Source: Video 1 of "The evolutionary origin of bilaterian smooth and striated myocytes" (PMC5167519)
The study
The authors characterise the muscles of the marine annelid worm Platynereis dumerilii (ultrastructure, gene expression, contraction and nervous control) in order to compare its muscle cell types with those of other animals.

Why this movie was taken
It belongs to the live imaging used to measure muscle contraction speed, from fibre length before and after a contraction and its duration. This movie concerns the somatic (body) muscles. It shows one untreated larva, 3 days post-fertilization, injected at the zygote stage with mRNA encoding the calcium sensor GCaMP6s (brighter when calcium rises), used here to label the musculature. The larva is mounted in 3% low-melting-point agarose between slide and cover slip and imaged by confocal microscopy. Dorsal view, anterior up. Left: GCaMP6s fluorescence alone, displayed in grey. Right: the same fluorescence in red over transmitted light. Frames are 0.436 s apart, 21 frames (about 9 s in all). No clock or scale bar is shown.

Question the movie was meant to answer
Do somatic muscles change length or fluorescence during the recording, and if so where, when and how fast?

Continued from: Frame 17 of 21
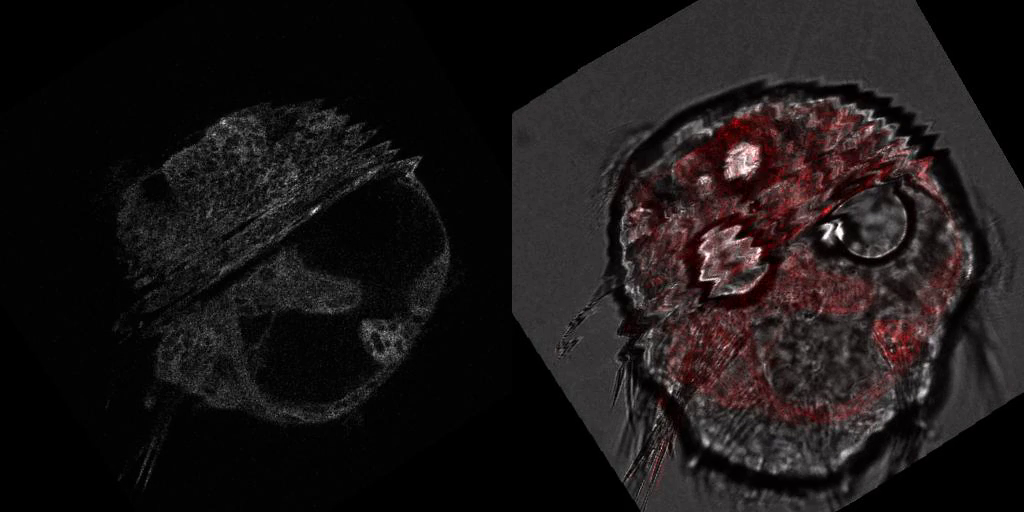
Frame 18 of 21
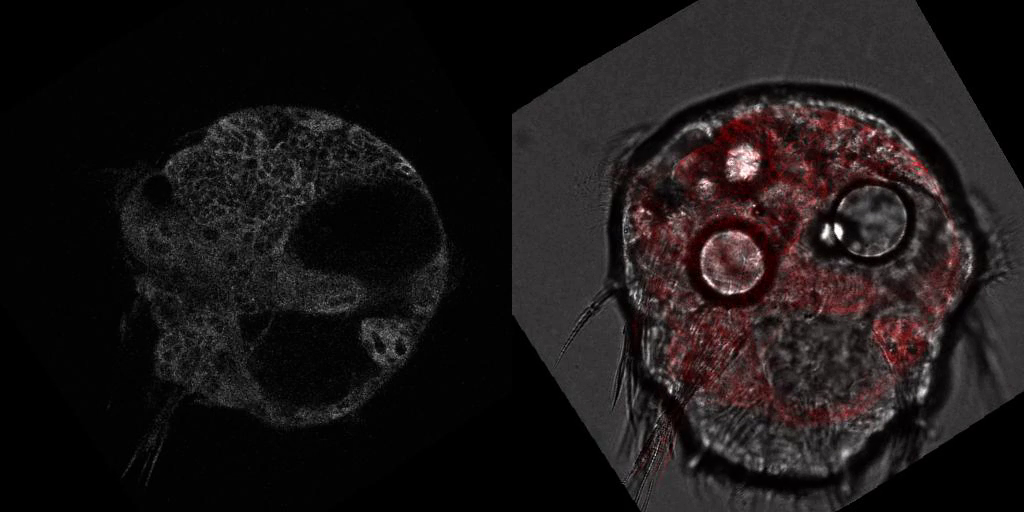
The larva is at rest again, so the jerk was brief and did not lead straight into another long contraction. Both lipid droplets are round and back in place, the head margin is smooth, and the anterior cells form a sharp honeycomb, so the ringing died out within about one frame interval. Some anterior cells differ from those seen before the jerk, so the tissue has settled at a slightly different depth.

After the frame 9 jerk, by contrast, the flank was folded and GCaMP6s had risen by the very next frame. Here the flank keeps its relaxed posture, the posterior yolk margin completes its slow return almost to its original place, and the bundle behind the medial droplet stays near background. A jerk therefore need not trigger a sustained contraction. If muscles caused it, they may be out of the section, or their calcium pulses too brief for this slow sensor; a mechanical knock remains possible.

The speck beside the lateral droplet has gone. The short bright streak at the lateral head margin is not its source: that streak was already in place during the jerk and lies much farther away than the jerk displaced any tissue. The speck is best read as sheared tissue, not local calcium entry.

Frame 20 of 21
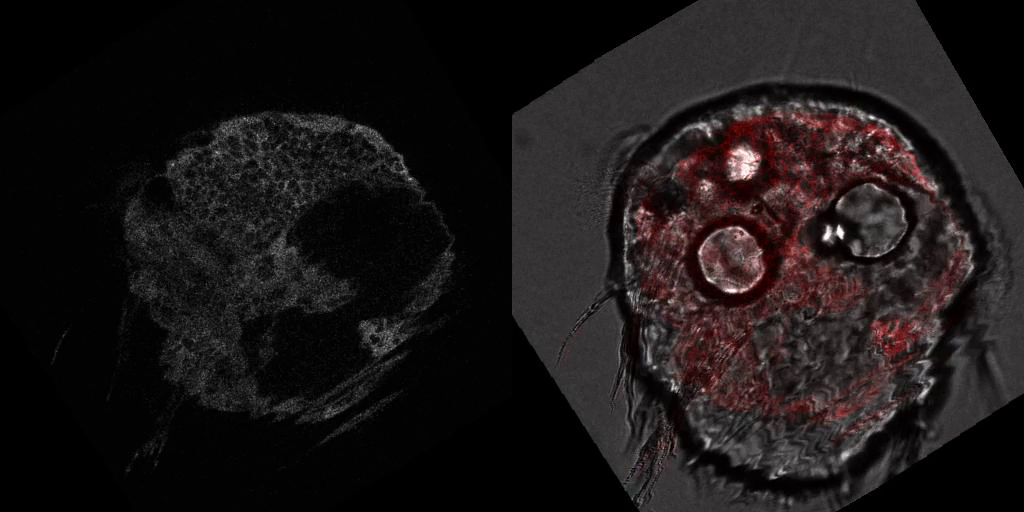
The trunk muscles stay at rest through frame 19, then the larva is jerked again in frame 20, about 1.2 s after the last jerk. The uneven spacing of the jerks argues against a regular vibration of the instrument, but fits intermittent muscle twitches and isolated knocks alike. The movement lasts through much of the scan: the posterior trunk is drawn into long, oblique streaks, the lateral margin is jagged, and the droplets have only small dents. As in frame 17, the displacement is largest where it begins and dies away toward the head, at the same rate of about 80 per second. It is therefore again one kick followed by ringing, caught near the start of the scan; the hind body need not swing more than the rest.

The streaks along the posterior yolk margin project past the body outline, so they are displaced tissue rather than newly lit longitudinal fibres. The opposite chaetal sac loses its clear holes and the mid-trunk strip its smooth outline, which fits shear plus a slight shift in depth.

GCaMP6s does not rise along the bundle behind the medial droplet, and the flank shows no clear refolding. Whether a sustained contraction follows, as after frame 9, is still open.

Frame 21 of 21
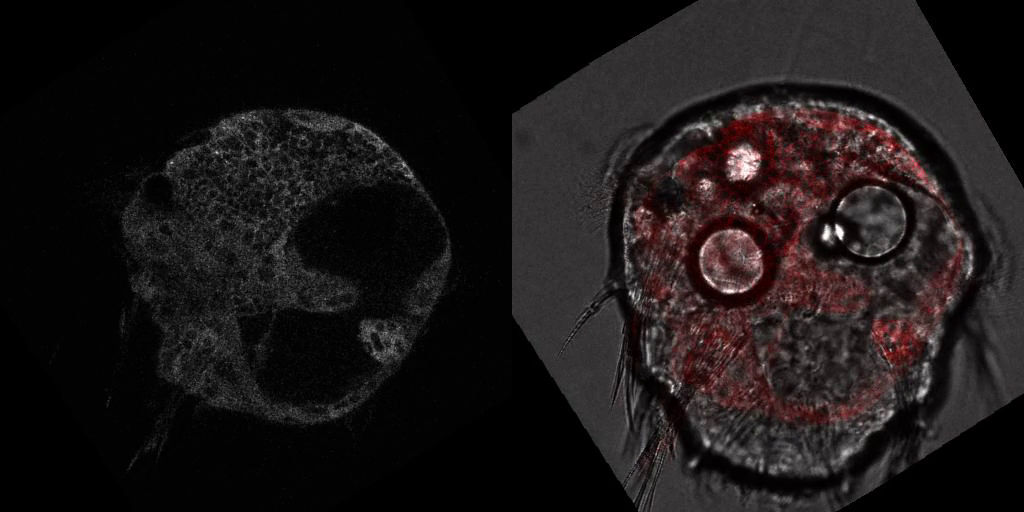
The trunk muscles are quiet as the recording ends, and the body has sprung back to its resting shape within about one frame interval. The droplets are round, the lateral body wall is smooth, and the opposite chaetal sac again shows its dark holes. The oblique posterior streaks have collapsed into one thin curved band along the yolk margin, confirming that they were sheared tissue.

GCaMP6s stays near background along the bundle behind the medial droplet. A faint line at the yolk edge there may be its resting strand, but it is no brighter than its neighbours. The flank has not refolded, so unlike the frame 9 jerk, this one brings no sustained contraction by the next frame; a later one would be missed.

Overall, the movie shows one contraction of about 2.6 s with a local calcium rise, and brief jerks without a resolved one. The jerks ring far too fast for muscle and move the whole body, so their teeth give no fibre shortening, and whether muscle or a knock supplied each kick remains open.

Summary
Striated somatic muscles move the chaetae and bend the trunk against a soft, yolk-filled body. In such muscle, calcium entering the cytoplasm allows shortening, and pumping it out allows relaxation, with the stretched tissue and agarose probably helping re-extension. The larva mostly rested but was jerked in frames 3, 4 and 5 (about 0.9-2.2 s), 9 (3.5-3.9 s), 17 (7.0 s) and 20 (8.3 s), without a resolved GCaMP6s rise. In frames 17 and 20 each jerk is one sudden kick followed by a dying oscillation of the whole body at about 80 per second, which is mechanical ringing; a twitch or a knock could have supplied the kick.

One longer episode stands out. In frame 8 (3.1 s) the chaetae and flank of one side shifted slightly, and the frame 9 jerk followed. At frame 10 (3.9 s) the same flank folded, the chaetae shifted and a probable muscle bundle beside the yolk brightened. The posterior yolk margin was drawn forward through frame 12 (4.8 s). The bundle's anterior patch was brightest in frame 12 and its posterior band in frame 13 (5.2 s). GCaMP6s dropped as the trunk re-extended at frame 14 (5.7 s) and neared background by frame 16 (6.5 s). The larva ended at rest.

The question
Partly answered. Fluorescence changes clearly: one bundle beside the yolk, on one side of the trunk, brightens within a frame interval (frame 10), peaks over frames 12-13, then decays with a half-time of roughly 0.35 s to near background by frame 16, about 2.6 s in all. Trunk length changes with it: beside the bundle, the posterior yolk margin moves forward by about a tenth of the body length over frames 10-12 (about 1.3 s), returns more than half-way in frame 14 and about four fifths by frame 16.

Fibre length is measurable only indirectly. The bundle's posterior tip recedes with this margin, so if its anterior end stays beneath the droplet, the bundle shortened by very roughly a fifth in about a second. The resting bundle could not be traced before activation and its ends may leave the section. The jerks give no contraction speed. The section shifted at frame 10, but moved back while the bundle kept brightening, so it cannot explain the whole signal.

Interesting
1. The contraction looks one-sided: the opposite chaetal sac narrows but does not brighten. This could reflect unilateral motor drive, as in bending. Individual muscle groups also contract spontaneously in other larvae held under a coverslip (PMC9876572). Confidence is moderate to low, because one optical section may miss active muscle. Fast volumetric GCaMP imaging with a muscle-specific membrane marker would test it.

2. The bundle does not switch off together: its anterior patch fades in frame 13 while the posterior band still brightens, and the trunk re-extends only in frame 14. Fibres with different activation times, or a depth shift that hides part of the patch, could explain this. I am fairly sure of the order, but not the cause. A faster calcium sensor imaged alongside a calcium-independent fluorophore would separate calcium from section changes.

3. Jerks leave no resolved calcium rise, and only the frame 9 jerk led directly into a seen contraction. That one grows toward the end of its scan and follows a small one-sided movement in frame 8, so it is probably the contraction's onset; the others may be knocks or twitches of muscles outside the section. Confidence is low. High-speed imaging with a fiducial bead in the agarose would expose mount vibration, and a neuromuscular or myosin blocker would test muscular origin.

